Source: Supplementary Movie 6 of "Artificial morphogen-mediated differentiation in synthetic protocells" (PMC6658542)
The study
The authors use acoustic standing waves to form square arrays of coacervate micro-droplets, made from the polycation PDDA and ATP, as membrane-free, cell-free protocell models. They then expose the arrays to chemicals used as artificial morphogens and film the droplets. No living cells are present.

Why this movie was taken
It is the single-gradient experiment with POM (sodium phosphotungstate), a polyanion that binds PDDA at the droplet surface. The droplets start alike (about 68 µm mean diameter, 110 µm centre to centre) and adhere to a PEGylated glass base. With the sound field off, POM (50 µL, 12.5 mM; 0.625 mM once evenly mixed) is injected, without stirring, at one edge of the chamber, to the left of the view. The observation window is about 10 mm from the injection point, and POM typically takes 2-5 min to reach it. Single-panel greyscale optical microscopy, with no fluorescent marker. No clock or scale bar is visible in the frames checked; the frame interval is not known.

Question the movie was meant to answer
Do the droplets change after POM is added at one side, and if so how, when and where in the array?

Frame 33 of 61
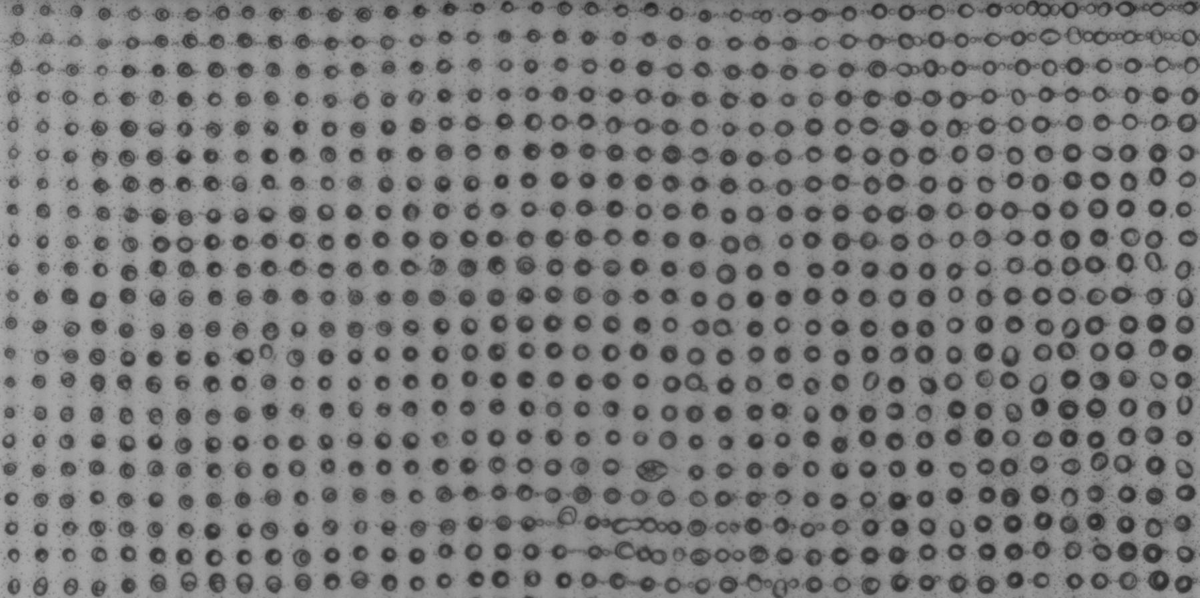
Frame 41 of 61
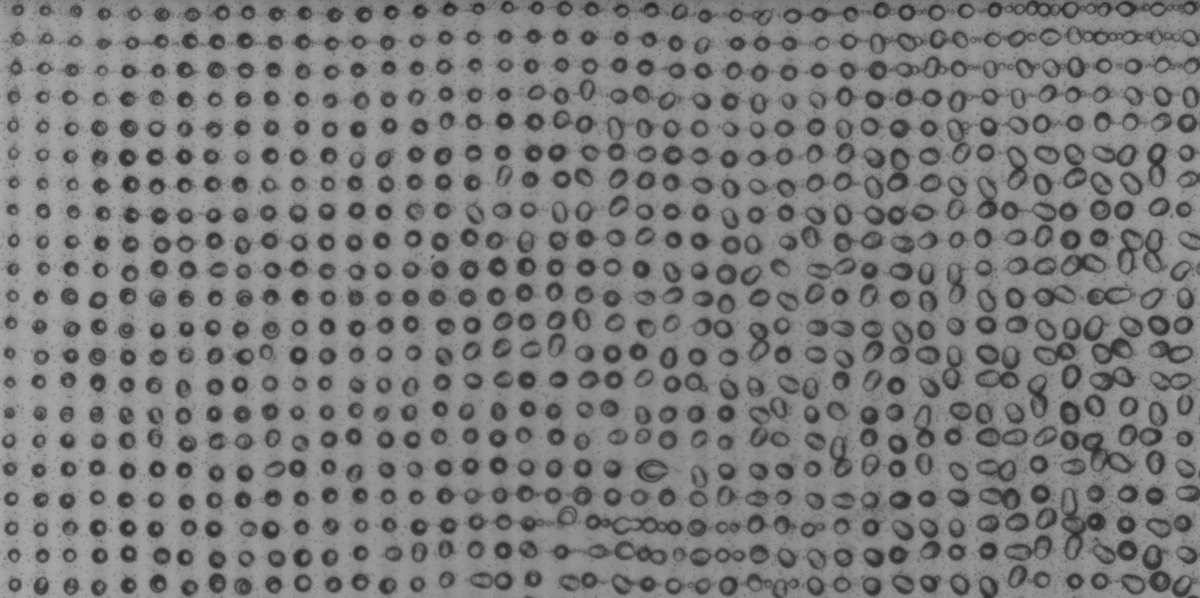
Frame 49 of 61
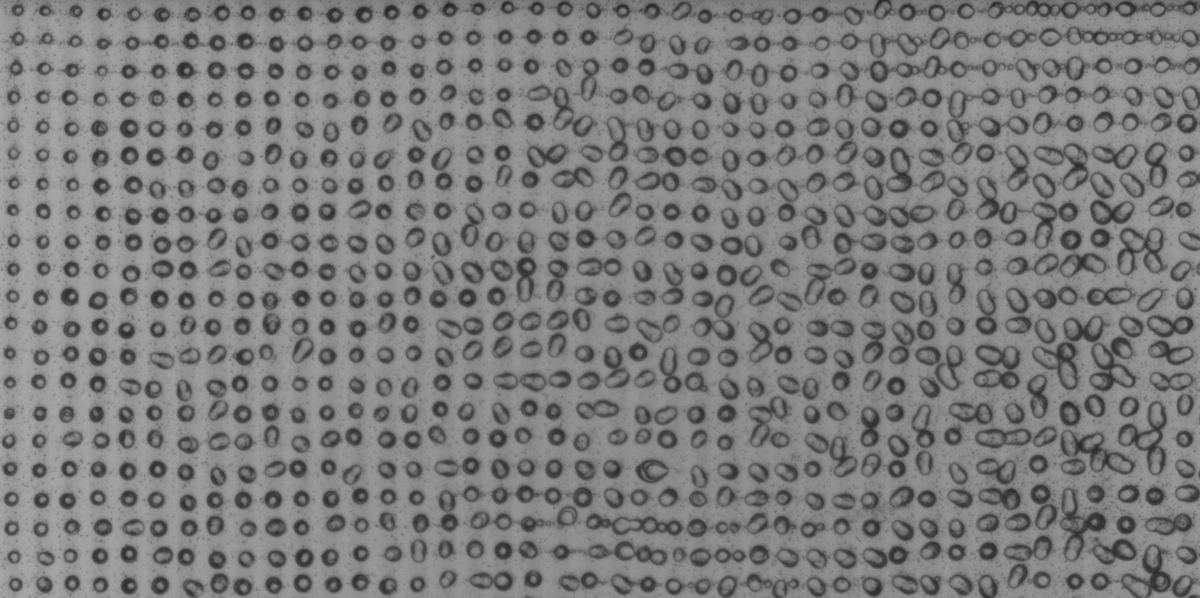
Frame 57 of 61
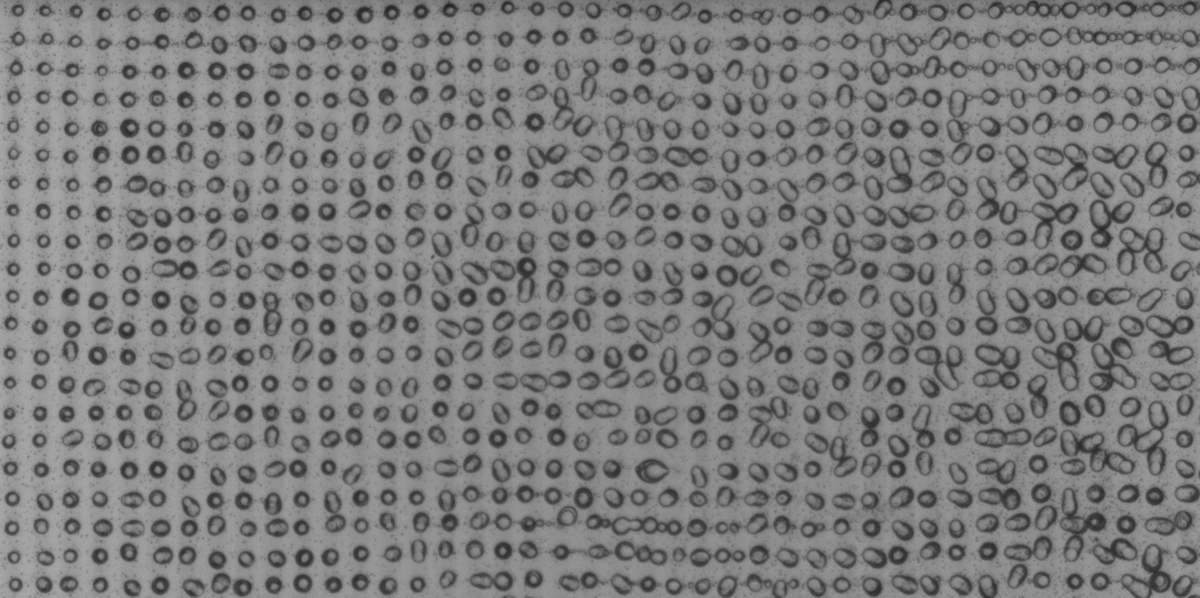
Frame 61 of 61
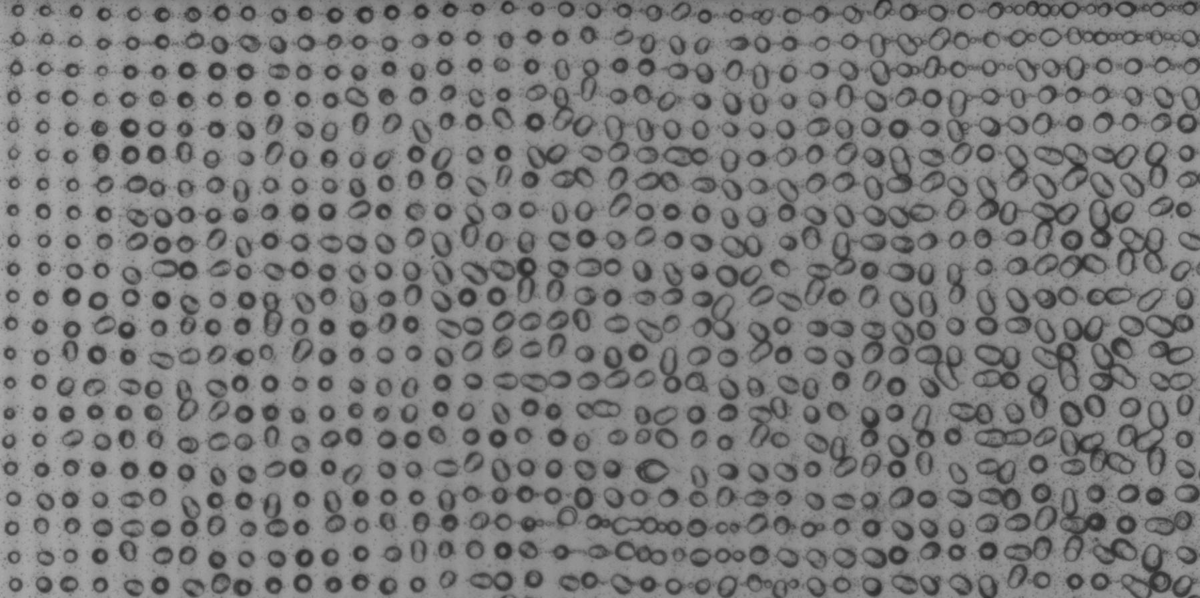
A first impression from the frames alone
Distorted vesicles are polarized: a thin-walled bulge extends from a thick, dark remnant ring. Seen: from about frame 35 many elongated vesicles are not uniform ellipses. One end keeps a dark, thick crescent or an inner circle, while the other is a thin-outlined extension, and this asymmetry lasts to frame 61. Inference: this resembles herniation or blebbing, with the lumen bursting through one weak spot and the unspent coacervate left at the opposite pole. That would be symmetry breaking in an initially round protocell. The earlier notes describe lopsidedness but not two persistent poles.

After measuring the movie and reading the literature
Tipped balloon droplets have two unlike ends
The stretched droplets do have two different ends that last to the end of the film, but the pale round end is the original footprint still stuck to the glass and the dark-edged end is the balloon that grew up and fell over, which the source paper largely describes and pictures.

Droplets of coacervate stuck to glass receive a polyanion (POM) from the left. Many fill with water and become elongated. The first reader saw that these have two unlike ends and proposed that a thin bulge bursts from a thick, dark coacervate remnant.

Two lasting unlike ends are there, with the roles reversed. I matched isolated elongated vesicles at frame 61 to the same droplets at frame 26. One end stays at the original site while the other reaches 8.9 px past the old outline (62 vesicles). The dark end is the one that moved (59 of 62; 66/69 in a time series that was mixed, 19/30, at frame 37). The pale, thin-outlined circle is the end that stayed.

Movie 4, stirred and at higher magnification, suggests why. Each balloon keeps a pale disc at its old site and lies over to one side. A dark crescent appears on the footprint side while the vesicle tips, then vanishes. The moved end has the darker rim in 57 of 62 vesicles in Movie 6 but only 1 of 15 in Movie 4, so rim darkness does not measure wall thickness. The darkness score was undecided in Movie 10 (71/129), although the pale foot is plain by eye there and in Movie 8. Spherical and multi-compartment movies lack such poles in the crops viewed.

The paper gives the mechanism: the base stays stuck, growth goes upward, and the column collapses. Its Supplementary Fig. 10 shows labelled ATP as a bright cap at the pale-disc end in about 20 vesicles read by eye; Fig. 1e shows label at both ends of one balloon. So coacervate may be left opposite the expansion, as the reader guessed, but at the pale foot and not in the dark ring. A z-stack is needed. Rupture at a weak spot is not required; the early lumen position predicts direction only slightly (54-61% against 50%).

A side result is less expected. Balloons lie away from the POM side: rightward in Movie 6 (79% of 147), leftward in Movies 10 (205/209) and 8 (38/38 in the balloon zone), where POM comes from the right. Fifteen stirred vesicles show no left-right bias. I found no mention in the passages and figures read. Flow, chamber tilt or SDS could cause it, with one movie per condition, so it is a lead only.

Overall: real poles, mislabelled, already pictured and largely explained by the authors.

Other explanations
1. Herniation through one weak spot, dark ring as unspent coacervate (first reader): about 7%. For: one-ended growth; uneven label in the paper's figure. Against: the dark end is the one that moved (59/62), while label is brightest at the pale end. Its predicted test, lumen off-centre towards the later bulge, is weakly positive: mean cosine 0.08-0.17 when measured at least 8 frames before movement, right side in 54-61% (n=396-589) against 50% by chance, above the permutation limit. This speaks slightly for it, though early optical tilt could do the same.
2. Overlap of two neighbours giving the inner circle: under 3%; it occurs in isolated vesicles.
3. Pure focus artefact without real polarity: about 5%. Focus explains rim darkness, not the fixed foot, the unequal widths or the label cap.

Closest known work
PMC6658542 (source, opened): nearest. Same vesicles, same mechanism, poles pictured in Fig. 1e and Supplementary Fig. 10. Left over: the cap at the foot in words, and the direction of fall. PMC6941959 (opened by keyword only): Ru-POM coacervate vesicles by related chemistry; no match for balloon, elongat-, asymmetr- or adher-. Not opened, abstract or opening only: PMC5059748, acoustic coacervate arrays with variable surface attachment; PMC9306657, silk coacervates inflating into vesicles; PMC9910039 and PMC12462236, reviews. None mentions polar or tipped balloons in the text shown.

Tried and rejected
Dark rim as wall thickness: rejected, the sign differs between Movies 6 and 4. Early lumen position as a strong predictor: 52 of 62 (84%) at frame 28 in the isolated subset fell to 54-61% when measured well before movement with the common offset removed. Drift as cause of the lean: removed using near-round vesicles or image registration, the lean stayed, although it weakened in Movie 6 (87% of 191 uncorrected, a check, to 79% of 147). Darkness score in Movie 10: inconclusive (71/129), perhaps because the threshold clips the pale foot, which was not shown. Label cap: judged by eye only.

